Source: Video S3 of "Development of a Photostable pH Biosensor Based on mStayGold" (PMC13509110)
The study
The authors engineer serapH1.0, a green fluorescent protein designed to be dim at acidic pH (about 5.5) and bright near neutral pH (about 7.4), and try it in living cells.

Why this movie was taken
It is part of the test of the sensor in human umbilical vein endothelial cells (HUVEC). serapH1.0 is fused to the von Willebrand factor propeptide to target it to Weibel-Palade bodies, secretory organelles with an acidic lumen. Live epifluorescence, one grey channel, about 24 h after transfection. Cells are stimulated with 100 µM histamine; near the end 10 mM ammonium chloride, a weak base that alkalinizes acidic organelles, is added. A white square appears at top left in the last frame; its meaning is not stated. Acquired at 10 frames per second, shown as 5-frame averages (0.5 s per frame), clock 0 to 189.5 s. White scale bar, length not given.

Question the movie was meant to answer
Does the sensor's fluorescence change after histamine and after ammonium chloride, and if so where, when and how?

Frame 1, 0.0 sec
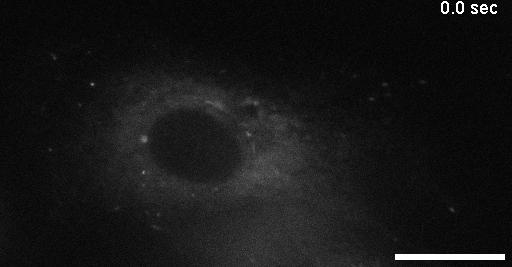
This endothelial cell stores von Willebrand factor (VWF) in Weibel-Palade bodies, rod-shaped granules that form at the trans-Golgi. From other work, proton pumps hold their lumen near pH 5.5, which helps VWF and its cleaved propeptide pack into tubules. Histamine acts through H1 receptors and Gq to release calcium from the ER, which drives the granules to fuse with the plasma membrane. An opening fusion pore lets protons escape, so propeptide-serapH1.0 should brighten abruptly at single granules, then fade if the soluble propeptide diffuses away. Ammonium chloride should instead reveal the granules still closed, because ammonia enters and neutralizes them without fusion.

The cell now looks unstimulated, with its sensor mostly silent. The nucleus excludes the signal, as expected for a fusion confined to the secretory pathway, and a dim haze surrounds it. That haze is probably newly made sensor in the near-neutral ER, plus autofluorescence and out-of-focus light. Only scattered faint puncta and a few short streaks beside the nucleus stand out; they could be less acidic or immature granules, Golgi elements or other vesicles. Few granules are visible, which fits an acid-quenched store, but this frame alone cannot distinguish quenched granules from absent ones. The ammonium step should.

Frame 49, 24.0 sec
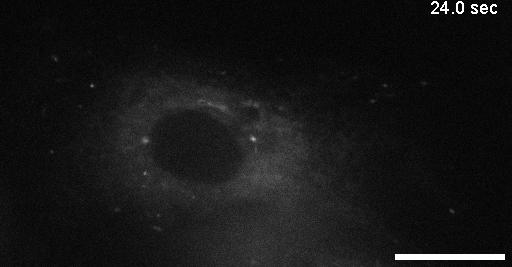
The cell still holds back its granule store: across these 24 s no new punctum flashes on and none disappears in a burst, so there is no sign yet of a histamine-type secretory response. The peripheral puncta keep their brightness and their positions relative to one another, which suggests tethered or slow-moving organelles.

The one clear exception is a single punctum close beside the nucleus, which is nearly steady for the first 12 s, then almost doubles in brightness by 24 s while creeping slightly away from the nuclear edge. A fusion pore should neutralize a granule's lumen almost at once, and this slow climb lacks that step. More probably this organelle is gradually losing acidity, gaining sensor by merging with other vesicles, or rising into focus; the focus wavers briefly near 13 s, but its neighbours regain their brightness, which argues against a lasting shift of the whole cell. A slow, restricted pore remains possible but is less likely.

Nearby, a rounded compartment stays dark within the haze, perhaps a vacuole that lacks the sensor or holds it quenched.

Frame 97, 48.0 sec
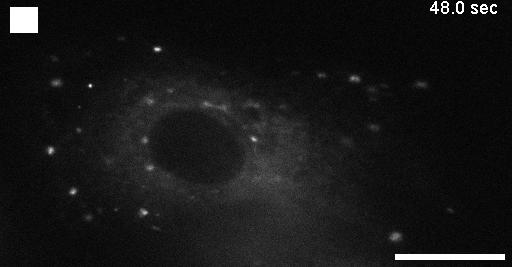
The cell has probably begun histamine-evoked exocytosis, with individual Weibel-Palade bodies opening and losing their acid. The square appears at 38.5 s and probably marks histamine. The first sites light up at 42.0–42.5 s and about sixteen have done so by 48 s, mostly toward the periphery and some near the nucleus, many stepping up within a second. That lag of about 3.5 s fits receptor signalling and calcium release, and the staggered onset suggests each granule fuses on its own.

Many of these sites were dark before, which supports an acid-quenched store. The perinuclear haze barely changes, as expected if that sensor was already near neutral pH. A weak base should brighten closed granules more synchronously.

Several early sites remain bright at 48 s, so propeptide lingers for at least about 6 s. Some look broad and rounded; in other work granules that fuse transiently collapse from rods to swollen spheroids (PMC4169479). One older punctum near the upper-left periphery sharpens slightly from about 36 s, which focus could explain, but then jumps abruptly at 42.0 s with the first new sites and begins to fade, as a partly neutral granule might if it opened and lost some cargo.

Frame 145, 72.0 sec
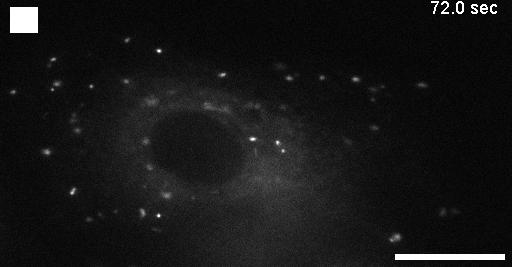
The cell passes from its opening burst into a sparser phase of probable exocytosis. Many further sites appear by 52 s, spread around the nucleus and the periphery, and then only stragglers follow, including one below the nucleus at 66 s. The readily releasable granules may be used up, or calcium may be falling from its peak; the movie shows neither directly.

Most opened sites hold their place and stay bright for 20 s or more, so propeptide-sensor escapes slowly. In other endothelial cells at 37 °C, tagged propeptide left fusion sites with a half-time near 2.6 s (PMC3214045), but it was mostly immobile inside granules that had fused only transiently (PMC4169479). Persistent sites here therefore suggest restricted or transient pores that let protons out but hold protein back, though cooler conditions could also slow release. A few sites do dim, by cargo loss, reacidification or bleaching. The broad site at the lower right breaks into several small foci, perhaps as its cargo rearranges.

Beside the nucleus, two neighbouring puncta respond in two stages. The first starts at about 51 s and the second at about 65 s; each gains roughly half of its signal within 1–2 s, then climbs for several seconds more. A narrow pore that neutralizes the lumen slowly would do this, as would movement into focus.

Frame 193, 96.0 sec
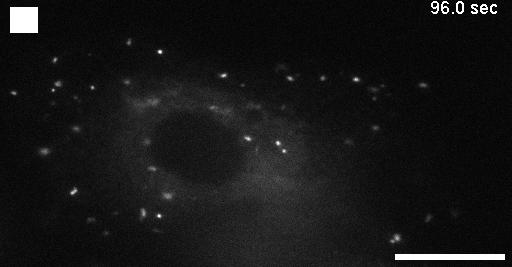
The cell has largely stopped opening new granules, nearly 60 s after the probable histamine addition. Only a few faint sites appear, including one above the nucleus from about 77 s, so the response behaves like a burst followed by a low tail. No cell-wide brightening has yet tested how many closed, acidic granules remain.

Most opened sites stay bright and nearly fixed through these 24 s, which strengthens the case for slow propeptide release without prompt reacidification. A dim pair left of the nucleus does fade away, through cargo loss, reacidification or defocus.

Two structures move independently of their neighbours. The older bright punctum beside the nucleus shifts slightly nuclearward and elongates, while a faint focus at the far lower right creeps toward the cell centre. These could be intracellular carriers, though cargo drifting on the surface is possible for the second. A patch at the nucleus's upper left broadens gradually, more like rearranging membranes or spreading cargo than a new fusion.

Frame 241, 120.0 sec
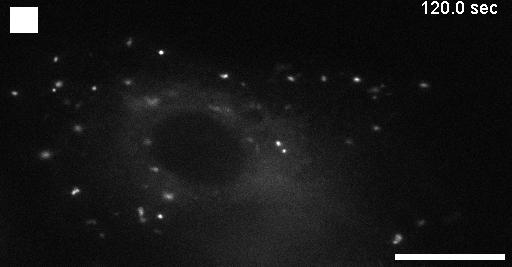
The cell is now mostly keeping its opened sites rather than opening more: no fresh burst appears between 96 and 120 s, and most peripheral puncta persist. Retained propeptide-sensor in a near-neutral environment remains the simplest reading. With no cell-wide brightening, the acidic reserve is still untested.

The decisive event is at the older punctum beside the nucleus, which is bright at 112 s and fades to a faint remnant by about 116.5 s, losing most of its signal around 113–115 s, while its two bright neighbours hold steady. That fall is too fast for bleaching and too local for a stage focus shift. It is a decline over a few seconds rather than a single-frame loss, and the remnant stays where the punctum was. The organelle may have discharged most of its cargo, or may have kept it and become acidic again, through renewed proton pumping, perhaps after a pore closed; movement out of focus is a third possibility. Brightness alone cannot separate lost cargo from quenched cargo, but a weak base should relight only the latter.

Below the nucleus, one site stretches into two connected foci, perhaps as cargo rearranges. The faint lower-right focus keeps creeping inward, consistent with a moving carrier.

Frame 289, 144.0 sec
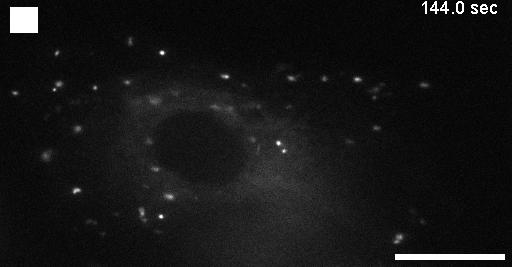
The cell stays in its late, quiet phase: no new burst of openings appears between 120 and 144 s, and most opened sites keep their place and brightness. About 105 s after the probable histamine addition, most have neither lost their propeptide nor reacidified. There is still no cell-wide brightening, so no ammonium effect is visible yet.

Cargo at the broad site on the cell's left edge loosens gradually, becoming more diffuse and dimmer while changing outline. VWF unfolding and propeptide slowly escaping would do this, though local defocus is possible.

A small elongated structure at the upper left holds still until about 136 s, then shifts outward and reorients by 140 s while its neighbours stay put. It may be a granule moving along the cytoskeleton, or a surface cargo plug swinging on a tether.

The punctum that faded beside the nucleus does not recover, but its faint remnant persists and drifts slightly away from the nuclear edge. That makes a brief focus excursion unlikely, yet an organelle emptied of most cargo and one holding acid-quenched cargo would both look like this. The faint lower-right focus is resolved as two separate foci by about 137 s, so this may be more than one carrier or a cargo patch coming apart.

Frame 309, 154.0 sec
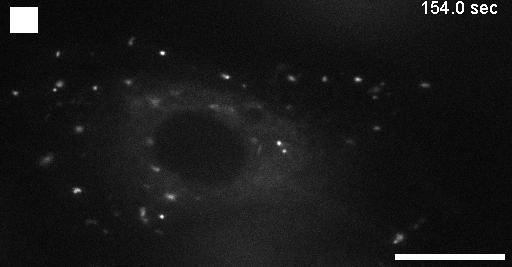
The cell stays in its quiet late phase: no new burst of openings appears, most opened sites hold, and the bright pair beside the nucleus is nearly unchanged. No hidden granule population lights up either, so the reserve that ammonium should expose still appears acidic or absent.

At the broad site on the left edge, cargo keeps rearranging: its rounded patch stretches into a slanted, dimmer streak by 154 s. Unfolding VWF drawn out on the cell surface would do this, taking propeptide with it, though a moving membrane compartment could look similar. The paired foci at the lower-right site also blend into a less distinct shape.

The diffuse glow below and to the right of the nucleus recedes while nearby puncta stay steady, and a featureless glow enters at the upper right by 154 s. This is probably out-of-focus light from moving material above the cell, perhaps stirred by fluid addition, rather than a pH change. Some of the earlier "perinuclear haze" was therefore probably not ER sensor.

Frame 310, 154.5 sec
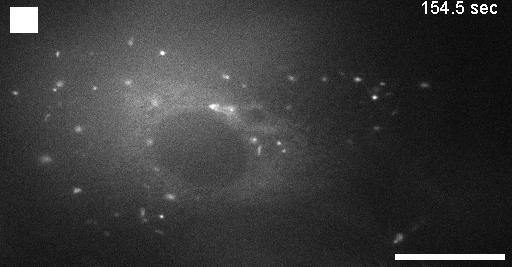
The cell has probably begun its response to ammonium chloride. Within 0.5 s, separate organelles brighten almost together, unlike the staggered histamine openings. An elongated structure along the nucleus's upper edge, a punctum and short rod to the nucleus's right, and a punctum among the upper-right sites all sharpen, with fainter foci farther out. Several were already dimly visible, so they probably held partly quenched sensor in acidic compartments. Ammonia crossing their membranes and binding protons would brighten them without fusion. The elongated structure could be Golgi or clustered granules.

The punctum to the nucleus's right is the faint remnant of the one that faded between 112 and 116.5 s, followed to this position. Its relighting suggests that it had not emptied: its sensor was retained and had probably been quenched by reacidification.

The bright pair beside the nucleus and some other opened sites dim instead. Already near neutral, they should gain little from ammonium, but their loss points to a simultaneous focus shift, which could also explain some gains. The broad glow, brightening even over the nucleus, is probably out-of-focus light rather than organelle pH. Persistence and further recruitment would strengthen the ammonium reading.

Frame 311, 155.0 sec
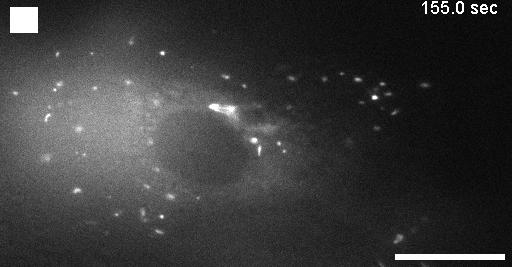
The cell's response to ammonium chloride strengthens, with still-acidic organelles neutralizing together across the cell. The gains of the previous half second persist and grow: the elongated structure along the nucleus's upper edge brightens and extends, as do the punctum and rod to the nucleus's right. New organelles join almost at once: a curved rod at the left, previously just visible, lights up along its length, and small puncta emerge nearby, below the nucleus and among the upper-right sites. The rod's shape fits a closed Weibel-Palade body keeping its packed VWF while its lumen alkalinizes, so some granules apparently escaped histamine-evoked fusion.

Most histamine-opened sites, including the rounded left-hand ones, change little, as expected if already near neutral. This selectivity weakens a focus shift as the main cause, though it may still contribute. The structure by the nucleus could be Golgi with immature granules. The broad glow moving leftward is probably out-of-focus light.

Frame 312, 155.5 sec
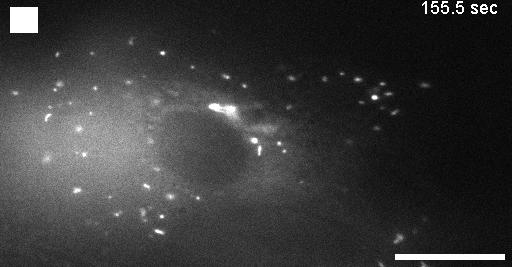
The cell keeps recruiting acidic organelles into the ammonium response, now mainly left of and below the nucleus. Several small puncta barely visible or absent half a second ago light up among the left-hand sites, and one already faint there brightens sharply. Short rods below the nucleus also gain strongly, while the curved rod, which brightened earlier, gains only a little and keeps its shape. Compact rods that brighten without spreading fit granules neutralizing while still closed, which strengthens the case for a reserve that histamine left unfused.

The rounded histamine-opened sites on the left change little, so a general focus change still explains this poorly.

Neutralization is not perfectly simultaneous: organelles right of the nucleus led, and these follow within about a second. Ammonia probably reaches parts of the cell at slightly different times as the solution mixes, though differences in starting pH or luminal buffering could also stagger them. A few new fusions cannot be excluded.

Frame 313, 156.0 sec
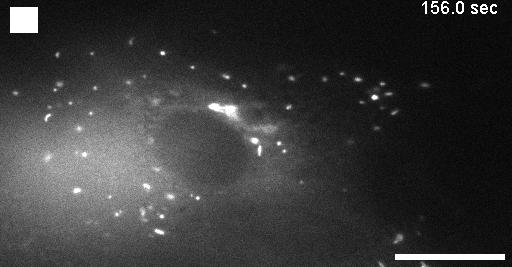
The cell's ammonium response slows abruptly: organelles that lit up first add little in this half second, after the strong gains of the second before. The curved rod, the rods below and right of the nucleus and the structure along its upper edge keep their outline and change little in brightness. Fast entry of ammonia followed by slower approach to a new steady pH would do this, so the pause need not be the final level; retained rod shapes still favour closed granules over fusion.

The clearer gains are mostly faint puncta among the left-hand sites, one above and right of the nucleus, and a tiny one beside an existing punctum below it. These may be smaller, more acidic or slower-buffering organelles, or lie where ammonia arrives later. The left-hand site that looked irregular becomes more compact and brighter, while the rounded histamine-opened sites still barely change.

The diffuse glow withdraws from the upper left and lies lower, leaving puncta in place. That independence supports out-of-focus light, and its retreat makes some faint puncta there easier to see, so their gains are less certain.

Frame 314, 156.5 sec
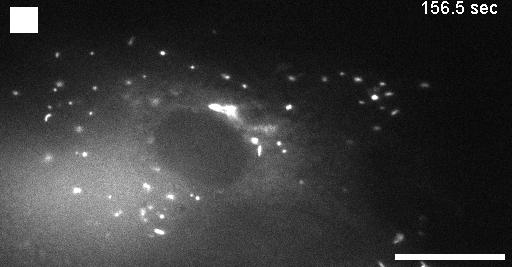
The cell has not finished neutralizing its acidic organelles: after the brief pause, many gain again in this half second, by more than the small recovery in contrast seen at histamine-opened sites. The curved rod brightens while keeping its outline, and the structure along the nucleus's upper edge changes little. Ammonia still mixing in, or proton pumps and luminal buffers resisting the rise, would give this slower phase, and retained rod shapes continue to favour closed granules.

One organelle is clearly late. The punctum above and right of the nucleus, which had begun to gain by 156.0 s, about doubles its gain while nearby histamine-opened puncta change little. That suggests slower neutralization through stronger buffering or a lower starting pH, although a single late fusion would look similar. At the lower left, a close pair now looks joined as its fainter member gains a little, perhaps two neighbouring granules or one irregular compartment.

Rounded histamine-opened sites on the left still show no comparable gain. The diffuse glow retreats further downward without carrying puncta with it, again consistent with out-of-focus light.

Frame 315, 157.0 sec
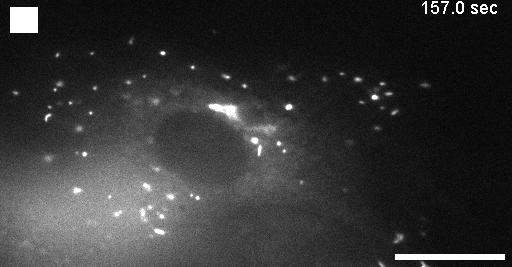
The cell is still neutralizing its acidic organelles: the curved rod and many small puncta gain a little more in this half second, while histamine-opened sites stay level. The same focus and fading glow act on both, so the difference points to rising luminal pH rather than better visibility. No new group of organelles joins, and the rods keep their outlines, with cargo still packed inside. About 2.5 s after the first gains, ammonia entry still outpaces the proton pumps in most of these lumens.

The late punctum above and right of the nucleus again gains much more than its neighbours and looks larger and rounder. Its climb now spans more than a second, which fits a slowly neutralizing organelle better than the sudden step of a wide fusion pore. Cargo spreading after a late fusion could look similar, so fading or further spread would help to decide.

Rounded histamine-opened sites on the left remain faint and diffuse, still without an ammonium gain. The broad glow sinks further while puncta stay put, so the dimming around them probably reflects lost out-of-focus light rather than a pH change.

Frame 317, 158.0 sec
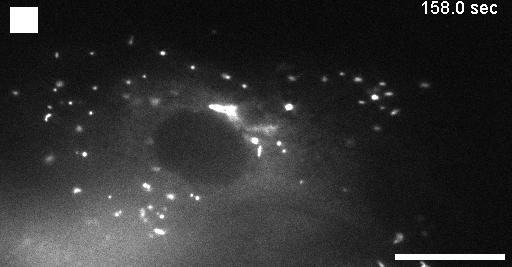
The cell's ammonium response is slowing but not finished: over this second the curved rod and many small puncta gain modestly, while histamine-opened sites change little. No organelle clearly drops out, and the rods near the nucleus keep their outlines. Around 3.5 s after the first gains, these lumens continue toward neutrality without visible cargo spread or loss, which continues to favour closed granules.

The late punctum above and right of the nucleus also keeps gaining, but by less than before, and holds its shape. That leans toward a slow neutralizer nearing its plateau, but many histamine-opened sites also retained cargo, so a late fusion is not excluded.

The close pair at the lower left separates again into two foci as the glow behind it falls, supporting two neighbouring granules rather than one irregular compartment. The glow keeps sinking without moving the puncta, so the darker surroundings reflect lost out-of-focus light, not reacidification. The rounded histamine-opened sites on the left stay diffuse, with no late ammonium gain.

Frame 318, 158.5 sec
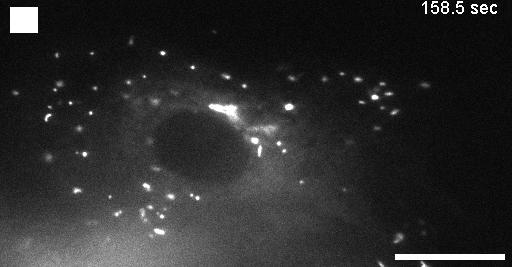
The cell's acidic organelles make only a small further gain in this half second, and none clearly joins, fades or bursts. The curved rod, the short rods near the nucleus and the structure along its upper edge keep their outlines, so their lumens have neither reacidified nor visibly released cargo about 4 s after the first gains. As long as the weak base remains, ammonia re-entry should offset the proton pumps, so the approach to a sustained level is expected.

The late punctum above and right of the nucleus is nearly level too, which still does not separate slow neutralization from fusion with retained cargo. The diffuse histamine-opened sites on the left remain dim; the broadest looks slightly rounder, but that change is too small to call cargo movement. The out-of-focus glow recedes further toward the lower left while the puncta within it persist, so the falling background there says nothing about organelle pH.

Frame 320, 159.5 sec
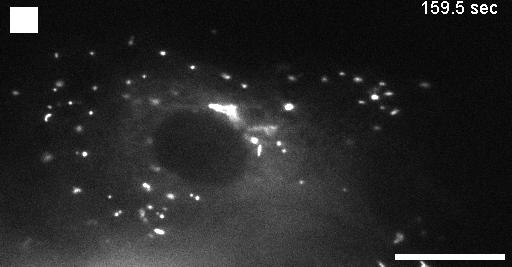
The cell reaches the top of its ammonium response: many small puncta gain a last increment over this second, while histamine-opened sites barely change. No organelle clearly joins or drops out, and the curved rod, the short rods near the nucleus and the late punctum above and right of it keep their shape. Neutralization has therefore taken about 5 s, a fast first second and then a slower rise, and these lumens still show neither reacidification nor visible cargo release.

Small changes of shape are confined to looser structures. The broad histamine-opened site at the left edge becomes slightly more ragged, and the mottled patch below the nucleus shifts its internal pattern, while compact neighbours stay fixed. Unfolded cargo moving at the cell surface could do this, with closed granules keeping theirs packed, but the changes are close to the noise.

The out-of-focus glow drops sharply at the lower left, leaving the puncta there intact. Membranes just right of the nucleus stand out more clearly as the haze thins, probably mainly through better contrast.

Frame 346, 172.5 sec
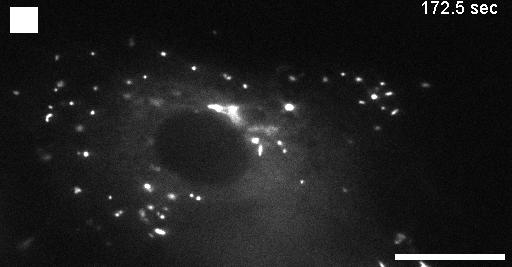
The cell keeps its ammonium plateau for another 13 s: the curved rod, the short rods near the nucleus and the late punctum above and right of it stay bright and compact, and no new group of organelles joins. About 18 s after the first gains, ammonia still appears to offset the proton pumps. Rod shapes this durable further favour closed granules with packed cargo.

The looser compartments change slowly instead. The structure along the nucleus's upper edge goes from a nearly solid wedge to a streak and a separate lobe joined by a thinner neck. Such remodelling suits Golgi or clustered membranes better than a single granule, though redistributed sensor or a small focus change could contribute. The broad histamine-opened site at the left edge becomes dimmer and more smeared while the compact punctum beside it holds, consistent with propeptide leaving unfolded VWF.

The lower-left glow is gone by 161.5 s with the puncta there intact, again pointing to out-of-focus light.

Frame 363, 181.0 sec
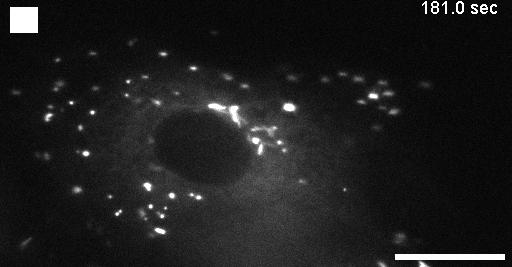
The cell holds its ammonium plateau until at least 179.5 s, with compact rods and puncta almost unchanged, so organelles still look neutralized about 25 s after the first gains. By 181.0 s the sharpness changes across the whole cell: upper-right puncta blur and widen together, while several hazy left-hand ones and a faint focus right of the nucleus become crisp. These opposite changes at one moment indicate a shift in focal plane, not fusion or a pH change.

The new plane resolves the membranes beside the nucleus. The structure along its upper edge becomes a streak and a narrow curved limb, and the haze to its right becomes thin, branching tubules. This supports Golgi or trans-Golgi membranes, where Weibel-Palade bodies form, carrying propeptide-sensor.

A correction follows: the smeared left-edge site now shows two small foci, so its earlier dimming, and the wedge's apparent remodelling, may partly have been defocus. Some diffuse left-hand sites likewise need not contain spread cargo.

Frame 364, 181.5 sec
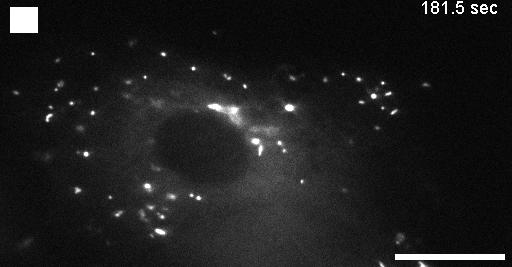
The cell stays on its ammonium plateau, about 27 s after the first gains. The sudden sharpness changes largely reverse within 0.5 s: upper-right puncta tighten into compact spots and short rods, while the tubules right of the nucleus and the curved limb above them blur into haze. Membranes could hardly dissolve and granules condense together this fast, so the focal plane has probably moved back, with no sign of fusion or reacidification.

The reversal shows how the organelles are layered. Many peripheral granules share one depth, while the probable Golgi tubules and several left-hand puncta, including the two left-edge foci, lie at another. Those puncta blur again as the curved rod at the left sharpens. The bright punctum and rod beside the nucleus stay visible in both planes.

One correction follows: the diffuse look of some left-hand sites was largely defocus, so their apparent lack of ammonium gain is weaker evidence that they had already fused.

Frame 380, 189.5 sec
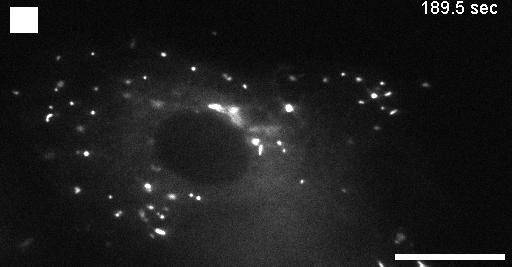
The cell ends the movie on its ammonium plateau, about 35 s after the first gains. The curved rod, the short rods beside the nucleus and most puncta keep their brightness, outline and place, and no organelle clearly flashes on or empties. While the weak base remains, ammonia probably keeps offsetting the proton pumps, and the durable rods still fit closed granules with packed cargo. With no washout, the movie does not test whether these lumens can reacidify.

The probable Golgi membranes stay hazy beside sharp granules, so the focal plane has settled and the earlier tubules have not been lost. A few faint organelles at the left and upper left shift slightly while their neighbours stay fixed, perhaps small carriers still moving.

Overall, the sensor reported two patterns: staggered, local gains after the probable histamine addition, consistent with fusion, and later near-synchronous gains consistent with neutralization of organelles that were still acidic.

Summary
Endothelial cells pack VWF and its propeptide into acidic Weibel-Palade bodies. Opening a granule to the medium lets protons escape, so propeptide-serapH1.0 should brighten at fusion; a weak base should brighten closed granules too. For the first 38 s the cell showed few puncta, apart from one beside the nucleus that brightened slowly from about 12 s. After the square appeared at 38.5 s, probably marking histamine, separate sites lit up one by one from 42.0 s, mostly by 52 s, with stragglers later. Of about 34 clear sites, some 25 still kept over half their peak gain a minute later, suggesting slow propeptide release without prompt reacidification. From 154.5 s, probably on ammonium chloride, nearly 40 spots brightened, including rods and parts of a Golgi-like structure along the nucleus; about 25 had been essentially invisible. They gained about half of the rise within a second and the rest by about 159.5 s, then held a plateau to 189.5 s, consistent with sustained neutralization without cargo loss. A moving out-of-focus glow and focus shifts, near 154.5 and 181 s, complicate brightness comparisons but not the main sequence.

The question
Yes, fluorescence changes in both phases, but the movie answers the question only partly. Compared with 0 s, the frames at 48–52 s and 120 s show new, scattered, local signals, staggered over seconds and largely persistent. Those at 154.5–159.5 s show a different, nearly synchronous gain in other organelles, including retained rods, while most histamine-opened sites end close to their earlier brightness. This fits fusion after histamine, then neutralization of organelles that were still acidic. The two companion clips show the same order in other cells. Where and when are clear; the cause is less so. The square does not name the addition and nothing marks ammonium, no independent marker shows fusion or pH, and focus changed. There is no calibration, vehicle control or pH-insensitive reference.

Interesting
First, most histamine-responsive sites kept their signal from about 50 s past 120 s. In other work at 37 °C tagged propeptide left fusion sites with a half-time near 2.6 s (PMC3214045), but was mostly immobile in granules after transient fusion (PMC4169479). Restricted or transient pores may therefore pass protons but hold protein; lower temperature could contribute. Retention is fairly certain, its mechanism is not. Extracellular VWF antibody, a membrane-impermeant quencher or brief acidic washes would test whether sites are open.

Second, the punctum beside the nucleus brightened slowly before the square, faded to a faint remnant between 112 and 116.5 s, and relit at the same place within a second of the ammonium response, close to its former brightness. It probably lost acidity, regained it and kept its cargo throughout. Retention is moderately likely; a change of focus or a second organelle at that spot is not excluded. A pH-insensitive tag, and a V-ATPase inhibitor that should prevent the fading, would test it.

Third, ammonium strongly brightened a structure along the nucleus, and near 181 s a focus shift resolved tubules beside it. Acidic trans-Golgi or forming granules may hold much of the sensor. The gain is clear and the identity moderately likely; TGN46 and VWF co-staining and a V-ATPase inhibitor would test it.

